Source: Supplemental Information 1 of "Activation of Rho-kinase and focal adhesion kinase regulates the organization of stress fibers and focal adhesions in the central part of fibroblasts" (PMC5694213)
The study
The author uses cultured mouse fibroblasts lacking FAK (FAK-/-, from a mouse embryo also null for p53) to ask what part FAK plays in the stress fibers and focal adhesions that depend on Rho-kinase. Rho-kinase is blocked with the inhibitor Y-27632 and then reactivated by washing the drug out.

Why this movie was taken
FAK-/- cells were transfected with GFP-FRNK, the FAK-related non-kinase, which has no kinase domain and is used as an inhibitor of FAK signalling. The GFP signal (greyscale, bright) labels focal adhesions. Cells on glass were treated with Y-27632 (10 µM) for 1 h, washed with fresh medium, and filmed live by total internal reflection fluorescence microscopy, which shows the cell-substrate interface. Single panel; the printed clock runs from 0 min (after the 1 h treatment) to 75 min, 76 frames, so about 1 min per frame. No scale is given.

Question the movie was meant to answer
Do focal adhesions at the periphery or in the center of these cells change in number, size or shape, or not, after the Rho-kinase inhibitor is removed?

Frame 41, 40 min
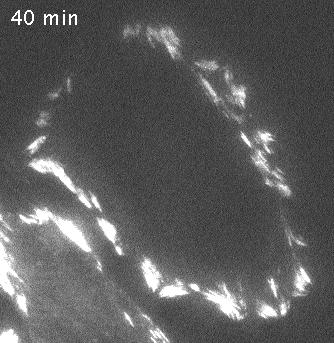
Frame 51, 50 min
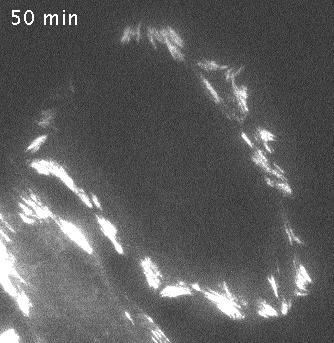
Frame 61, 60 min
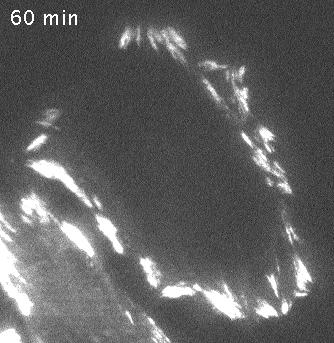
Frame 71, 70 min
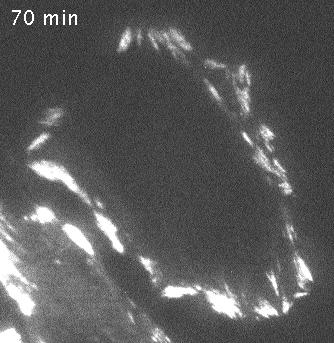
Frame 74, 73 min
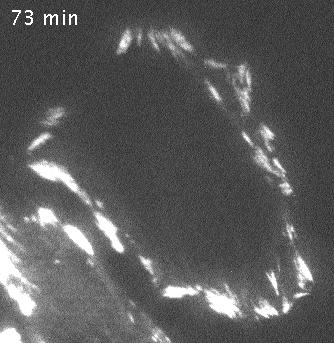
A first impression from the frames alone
Anchors on both sides of a bare rim stretch reorient to point at each other. Seen: plaques within this stretch disappear between about 33 and 55 min. The dim cluster on one side then lengthens into oblique streaks and the nearest far-rim plaque enlarges and tilts, until at 74-75 min their long axes roughly aim at each other across the gap. Inference: once intermediate anchors are lost, one unlabeled contractile arc may load only the two ends, so adhesion orientation reads out a load transfer. Orientation separates this from simple enlargement. The last step spans the suspected recording gap, but the trend starts earlier.

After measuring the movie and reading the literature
Anchors beside a bare cell edge change unevenly
In one fibroblast, a stretch of edge lost its anchors and the anchors at its two ends ended up lying roughly along the new edge, but only one of the two changed direction and they did not turn to point at each other.

The load-transfer idea cannot be tested here: this cell has no actin or force signal, and no other movie offers a comparable gap. Two tests that could be run did not support it. The end anchors did not converge, and their alignment with the line between them was no better than that of some other neighbouring rim pairs (3 to 5 of 14 to 20 pairs).

What is seen is one event in one cell. After Rho-kinase was released from inhibition, a stretch of rim at the narrow upper end lost its plaques; their summed area fell from 557 px at frame 21 to about half by frame 36 and zero by frame 51.

One of the two flanking anchors then changed direction. The cluster on the corner side went from about 85 to about 47 degrees between frames 26 and 55, trailing the loss by about 5 min. It faded and regrew meanwhile, so new plaques may have replaced old ones. The plaque below it already had that direction at frame 31. The far plaque grew and lengthened, but along an axis of about 60-67 degrees from when it could be resolved, and its growth began before the loss; its apparent tilt comes from fusing with a neighbour at low threshold. The angle between the two went from 14 to 21 to 25 degrees. The most striking last step crosses a discontinuity like 8-10 min of ordinary change.

My preferred reading, about even odds, is that the rim pulled in and the anchors beside it grew along the new edge. At the end both axes lean towards the cell interior, as an inward-bowed edge would require, but the haze boundary did not show such a bow. Actin bundles line bare edges in GFP-actin cells of the same line, which is support by analogy only. General recovery, which turned the whole cap into a fan of streaks, is a serious rival, and a still in Fig. 2A, apparently of the same cell, shows a similar gap. The lower rim lost a plaque too late to serve as a repeat, and its neighbours barely moved.

The paper reports no change in adhesions, although Fig. 3 shows the event. The nearest known result is that adhesions at the ends of an actin arc turn along it and enlarge (PMC4714978). What remains is one example, in a cell without FAK, in which one of two end anchors did so.

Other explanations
1. General Rho-kinase recovery or ordinary rim-parallel growth, independent of the gap (about 30%). For: the upper cap changes from rim dots to oblique streaks and C is one end of that fan (61, 87, 121, 115, 135 deg at frame 76); C enlarges from frame 1; other rim pairs show the same alignment. Against: A changes over the same minutes as the local loss.

2. Return to a pre-existing layout (about 15%). Fig. 2A shows what looks like the same cell and neighbour at an unstated time, with a bare stretch in the same place flanked by oblique plaques. Identity is a visual judgement; it may be before the drug or later.

3. Turnover rather than rotation. This is compatible with any of the above: A faded and regrew, so its new axis may belong to new plaques.

4. Segmentation or discontinuity artefact (about 5%). It explains the claimed tilt of C and part of the 75-76 pose, not the change of A, which was largely complete by frame 55.

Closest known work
PMC4714978 (Tojkander 2015, opened), the nearest: as transverse arcs fuse, "distal" focal adhesions linked to the arc ends turn, align along the arc and enlarge, while those linked to its centre do not. Same: growth and alignment at two ends. Differs: U2OS cells, actin imaged, adhesions linked through dorsal fibres; no loss of intermediate rim plaques, no FAK removal, no inhibitor washout. Left as new here: one example beside a stretch of edge that lost its plaques, in a FAK-null FRNK cell, with only 1 of 2 end anchors changing axis.

PMC8391736 (opened): circular, inward-bent contractile actin arcs spanning non-adhesive gaps, with arc tension acting on the end adhesions. Differs: micropatterns, no plaque angles over time in the passages read.

PMC4352062 and PMC5795008 (abstracts only): stress-fibre tension, and adhesion responses to ROCK perturbation; general support only.

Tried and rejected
- Single low threshold for C: merged with its neighbour and gave a false rotation; replaced by core thresholds and a fixed box.
- Reading the 75-76 pose as the end of a trend: rejected because of the discontinuity and because A moves further off the chord there.
- Edge from averaged haze: near the chord, but curvature unresolved and mostly on the outer side. A faint ridge in some profiles was not trusted.
- Gap-specific alignment: compared with all neighbouring rim pairs and not distinguished. Merged plaques limit that comparison.
- Lower-rim gap as a repeat: loss too late. The first attempt used wrong boxes and crashed.
- Other movies as repeats: no adhesion marker or no comparable gap.

